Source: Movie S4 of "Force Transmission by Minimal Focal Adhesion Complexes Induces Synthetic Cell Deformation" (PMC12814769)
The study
The authors rebuild minimal focal adhesion-like complexes from purified proteins (kindlin-2, talin-1, FAK, paxillin, zyxin, VASP) on giant unilamellar vesicles, cell-sized lipid sacs whose membrane contains PIP2 and integrin β1 tails. Actin is then polymerised on the outside. There are no living cells.

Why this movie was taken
Nonmuscle myosin IIa was added after the actin network had formed, to test the complexes under contractile force. The paper uses 0.05 or 0.5 µM myosin; which applies here is not stated. Four panels show the same vesicle, left to right: greyscale (not labelled; probably fluorescent integrin β1 tails, as in the paper's other figures), paxillin marking the protein complexes (magenta), actin (yellow), and a magenta/yellow merge. Corresponding figure images are fluorescence z-projections. Printed clock from 0 to 15 min, 6 frames; in the related figure plot, time 0 is myosin addition. Scale bar 10 µm.

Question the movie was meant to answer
What happens, if anything, to the vesicle, the actin and the protein complexes after myosin is added?

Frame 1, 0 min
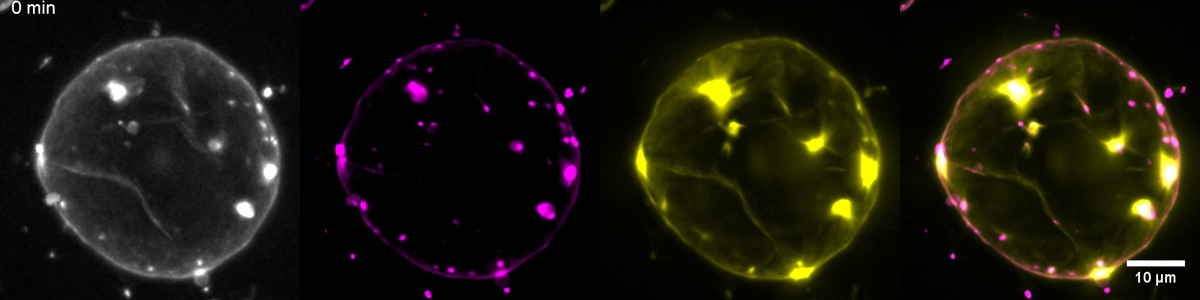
This is a stripped-down cell adhesion: a lipid vesicle about 43 µm across whose membrane carries PIP2 and integrin β1 tails, with adhesion proteins assembled on its outer face and actin polymerised over them. In cells, kindlin and talin bind integrin tails and PIP2, talin and VASP connect to F-actin, and FAK, paxillin and zyxin help build the complex, so that actomyosin pull reaches the membrane. Adding myosin IIa asks whether these minimal complexes can bear such a pull, or whether the actin slides, tears off, or drags complexes and membrane along.

At time zero the complexes have already gathered actin. Paxillin forms micron-scale clusters over a weaker layer along the membrane, and the largest clusters carry dense actin that spreads beyond them and tapers into points, as expected if filaments are anchored there and bundle outward. Several small paxillin clusters at the rim have little actin, so recruitment is uneven. The coated surface is not perfectly smooth even now. A long curved line of actin and probable integrin crosses it from the left-hand rim cluster, and a fainter, broader band of both runs some 17 µm down from near the top, sharp only over a short stretch. Either could be integrin along an actin bundle or a shallow membrane fold. If this is a projection, clusters that look interior probably sit on the near or far surface. The outline is nearly round, with slight corners near some actin patches; one frame cannot show whether those reflect tension.

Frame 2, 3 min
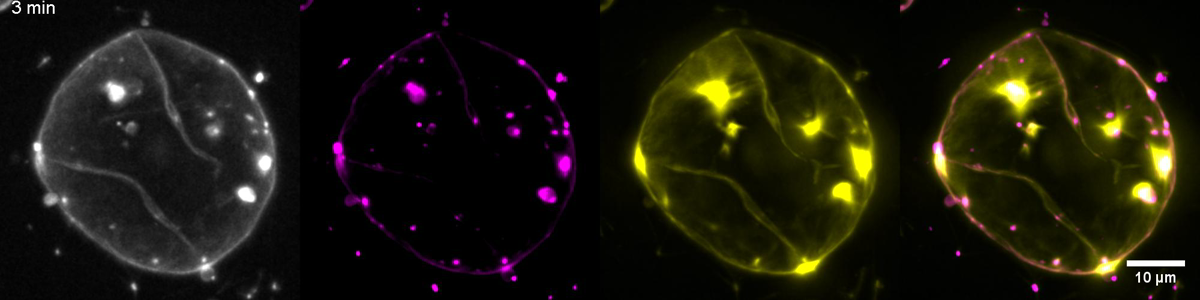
The actin shell is probably starting to contract and crease the membrane with it. The faint band below the top of the vesicle sharpens into a continuous crease that runs from the rim down across the face. Integrin and actin follow its whole length and paxillin its upper half, and in places it splits into two parallel strands around a paxillin spot. That favours a membrane fold lined with complexes and actin over a bare bundle, and the older curved line probably is one too; it now reaches the actin-rich cluster at the bottom rim. The vesicle sharpens to a point where the new crease meets its edge, and this apex moves outward by about 1.5 µm while the lower rim draws in by 1-1.5 µm. The vesicle changes shape while its projected area hardly falls.

The complexes hold. The large clusters keep their actin, and two on the right move closer together, from roughly 8 to 6 µm in projection. A small paxillin cluster, probably the same one, slides about 4 µm across the face toward an actin-rich patch. A close-up of the same vesicle (Movie S6) shows the small cluster sharp and the patch blurred, so the two lie at different depths and need not be drawn together. The left-hand clusters barely move, so simple drift does not explain these motions; tilting or loss of volume could still contribute.

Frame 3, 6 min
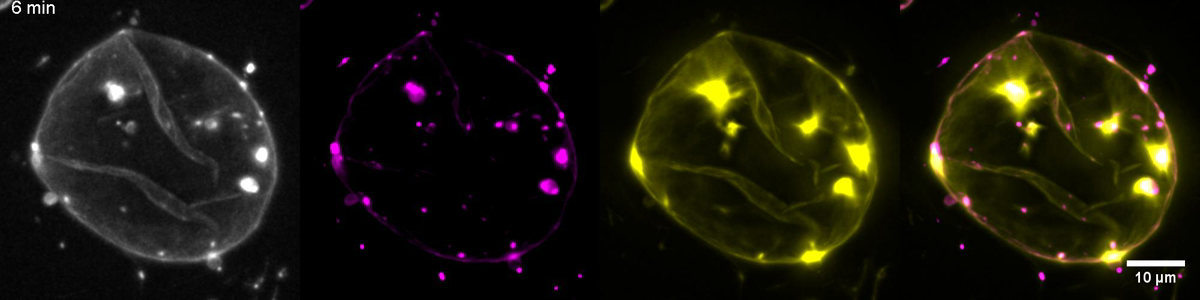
The vesicle membrane is buckling further, as expected if its actin shell keeps contracting around membrane that cannot shrink with it. Both folds open into wider pleats. On the lower one, paxillin spots on opposite edges separate from about 1 to 2 µm, while two on the same edge keep their spacing of about 4 µm and move together toward the vesicle's middle. The complexes therefore seem to ride with the folding membrane rather than slide over it. On the right, small paxillin clusters move inward from the rim and fall roughly into a row. The leading one crosses over the deeper actin-rich patch and comes out on its far side, so the patch has not captured it.

A side fold, seen in actin and the probable integrin signal, now runs from the lower pleat toward the lower right-hand cluster, and the pleat's end near the bottom cluster has become a broad curve. Dense clusters probably act as anchors where tension converges. The bottom rim has drawn in by about 2 µm, while the big clusters keep their actin and the right-hand pair barely gets closer. Volume loss could also produce this wrinkling; myosin is not shown, so the cause remains inferred.

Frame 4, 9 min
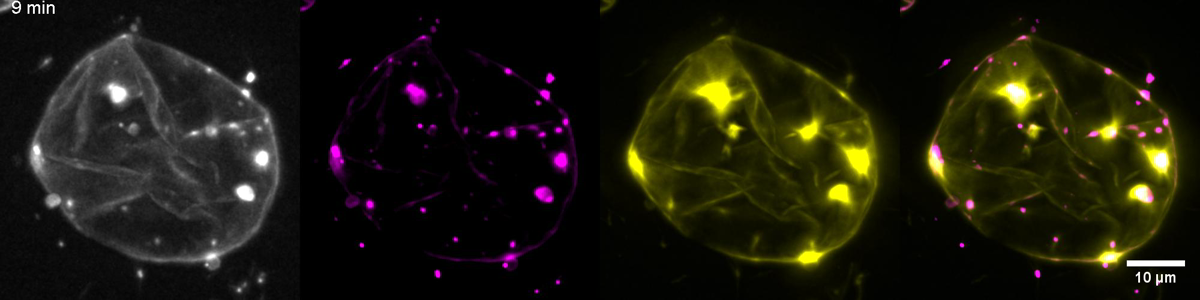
The actin-coated membrane shifts from two separate pleats to a joined network of folds, probably because its contracting shell now pulls between several anchors. The two older folds branch and meet near the vesicle's middle, where a new fold arrives from the lower-left rim. Another set of folds opens on the upper left, between the apex and the left-hand cluster. On the right, a crease seen in integrin, paxillin and actin runs through the row of small paxillin clusters to the rim. The cluster nearest the centre now looks almost twice as long as wide along this crease, which could mean stretching under tension or coated membrane seen edge-on.

The upper-right rim flattens and draws in by 1.5-2 µm, but overall width and projected area barely change, so the shell is reorganising more than shrinking. The large clusters keep their actin, with no visible tearing. The right-hand pair separates again to about 6.7 µm, so the shell is not simply gathering its clusters; surface tilting may move them in projection. Along the lower-left rim paxillin fades almost completely, but integrin and actin dim there too while other rim sectors hold steady. That fits membrane refolding away from the imaged depth better than paxillin leaving it, especially as weak paxillin falls below what the display shows. Volume loss remains possible.

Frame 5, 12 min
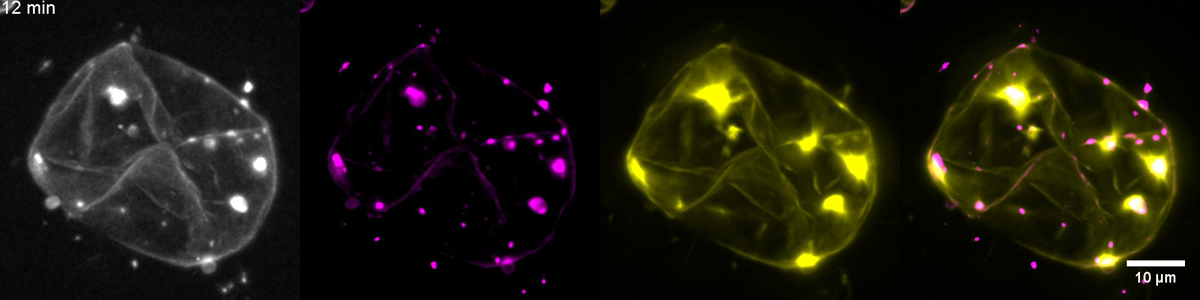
The actin-coated membrane gathers its loose folds into a few sharp creases that meet near the vesicle's middle. One now arcs continuously from the lower-left rim cluster, another comes from the top, a third runs down toward the bottom cluster, and the right-hand crease reaches the same junction. Integrin, paxillin and actin all trace the main creases, and on the arc and the downward crease all three strengthen. The stronger paxillin line therefore probably reflects coated membrane folding edge-on or doubling up rather than new recruitment.

At the small lower-left cluster the bright rim turns inward and continues along the arc, while the outer rim beyond it is now faint in every signal. The panel below the arc has probably sunk away from the imaged depth or folded under its neighbour. The lower-left and upper-right rims and the apex each draw in by roughly 1.5 µm while the width stays similar, so the vesicle becomes more angular and its projected area falls by about 7%. Thin sheets pulled between fixed points, or losing internal volume, crease this way, so this still cannot separate myosin contraction from deflation.

The big clusters keep their actin without visible tearing. The right-hand pair spreads to nearly 8 µm, close to its starting spacing, as the surface between and around them refolds.

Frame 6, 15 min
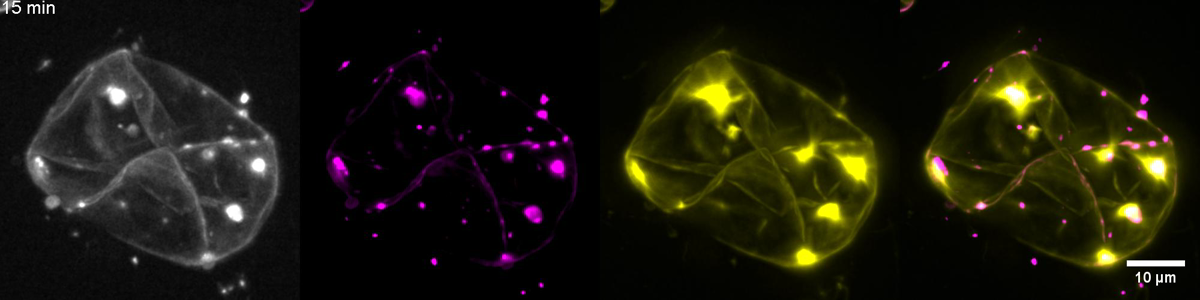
The actin-coated membrane sharpens its fold network into creases that end at clusters. The downward crease, frayed near its end at 12 min, is now one sharp line of integrin, paxillin and actin reaching the actin-rich bottom cluster. A short actin-lined fold near it leads to the lower-right cluster. Actin along the outer part of the right-hand crease brightens severalfold less than it would if bundles were newly built there alone: it roughly doubles, and integrin rises nearly as much, so the coated shell is probably being packed into the crease, with any extra bundling of filaments unresolved. This fits tension routed between anchors, though deflation could still crease the shell.

The upper-right rim draws in by about 1.5-2 µm with its paxillin clusters, the apex and lower-left rim draw in by a further 1-1.5 µm, and the projected area falls by about 5%. The row on the right-hand crease moves down with it, keeping its order. The actin-rich cluster moves about 2 µm and slides out below the crease. It has not split: its paxillin spot was already separate from the row, and it stays blurred in the companion close-up (Movie S6) where the row is sharp, so it sits on another layer of the surface.

The right-hand pair spreads to about 9 µm, past its starting spacing, so the shell deforms unevenly rather than gathering clusters together. Through 15 min the vesicle crumples, but the major clusters keep their actin without visible tearing.

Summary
This system rebuilds the chain linking actomyosin to a membrane. Integrin tails and PIP2 hold kindlin, talin and their partners on a vesicle, and these complexes recruit actin. At 0 min, paxillin clusters already carry dense actin with tapering points, on a nearly round vesicle about 43 µm across that has one long, probable fold and a fainter second band. By 3 min that band has sharpened into a second fold running down from the top, and the rim comes to a point there. The folds widen into pleats at 6 min and branch into a network at 9 min. By 12-15 min they have sharpened into creases that meet near the middle and reach several clusters, and the bright lower-left rim turns inward along one of them. The width stays near 45 µm while the height falls from about 46 to 40 µm, and the projected area shrinks by about 16-18%, mostly after 9 min. The coated membrane therefore crumples rather than shrinking evenly. The major clusters keep their actin throughout and mostly move with the surface. The right-hand pair goes from about 8 to 6 µm, then spreads to about 9 µm, so clusters are not simply gathered together.

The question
The movie answers this partly. After the time presumed to be myosin addition, the vesicle crumples, its actin shell folds with the membrane, and the large complexes persist with actin attached. Comparing 0 and 3 min shows the onset, 9 min the fold network, and 12-15 min the sharp creases. There is no visible tearing, wholesale actin detachment or collapse into one cluster. Two companion movies help. A vesicle filmed during actin polymerisation, before any myosin step (Movie S2), stays round for 20 min as its network forms. Another vesicle after myosin (Movie S3) also comes to a point and folds, though without clear loss of projected area. Contraction transmitted through the complexes fits all this, but myosin is not shown, its dose is unknown, and no matched, myosin-free vesicle was followed after its network had formed. Deflation could look similar, and one fold existed at 0 min. The movie therefore shows that the complexes survive deformation, not how much force they bear.

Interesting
1. The crumpling implies lost volume. A nearly round vesicle cannot fold deeply at constant area without losing volume or gaining membrane. Contraction might squeeze fluid out through leaks, or an osmotic change might drain it; in another actomyosin liposome system the vesicles were deliberately deflated slightly so that they could deform [PMC11236970]. I am fairly sure of the geometry, unsure of the cause. Test: encapsulate a dye, measure volume in 3D, match osmolarity, and compare active with blebbistatin-inhibited myosin.

2. Creases end at or pass through clusters, especially at 15 min. Clusters may be stiff anchors that focus tension, or simply pin folds during deflation. Overlap in projection can mislead: the actin-rich cluster beside the right-hand crease lies at another depth, whereas the small clusters strung along it are at the crease's own depth. Confidence is moderate. Test: laser-cut creases and measure recoil, with and without myosin, or vary cluster density.

3. Creases strengthen at 12-15 min in integrin, paxillin and actin together, and the lower-left rim fades in all three, so folding and loss of focus explain both better than paxillin moving to tension. Against this, the weak paxillin on the oldest fold dims from 0 to 6 min while integrin there holds. Complexes might leave the thin layer or exchange, but bleaching and a display that hides weak paxillin could explain it. Confidence is low. Test: 3D paxillin-to-integrin ratios against a lipid dye, plus photobleaching recovery on creases.

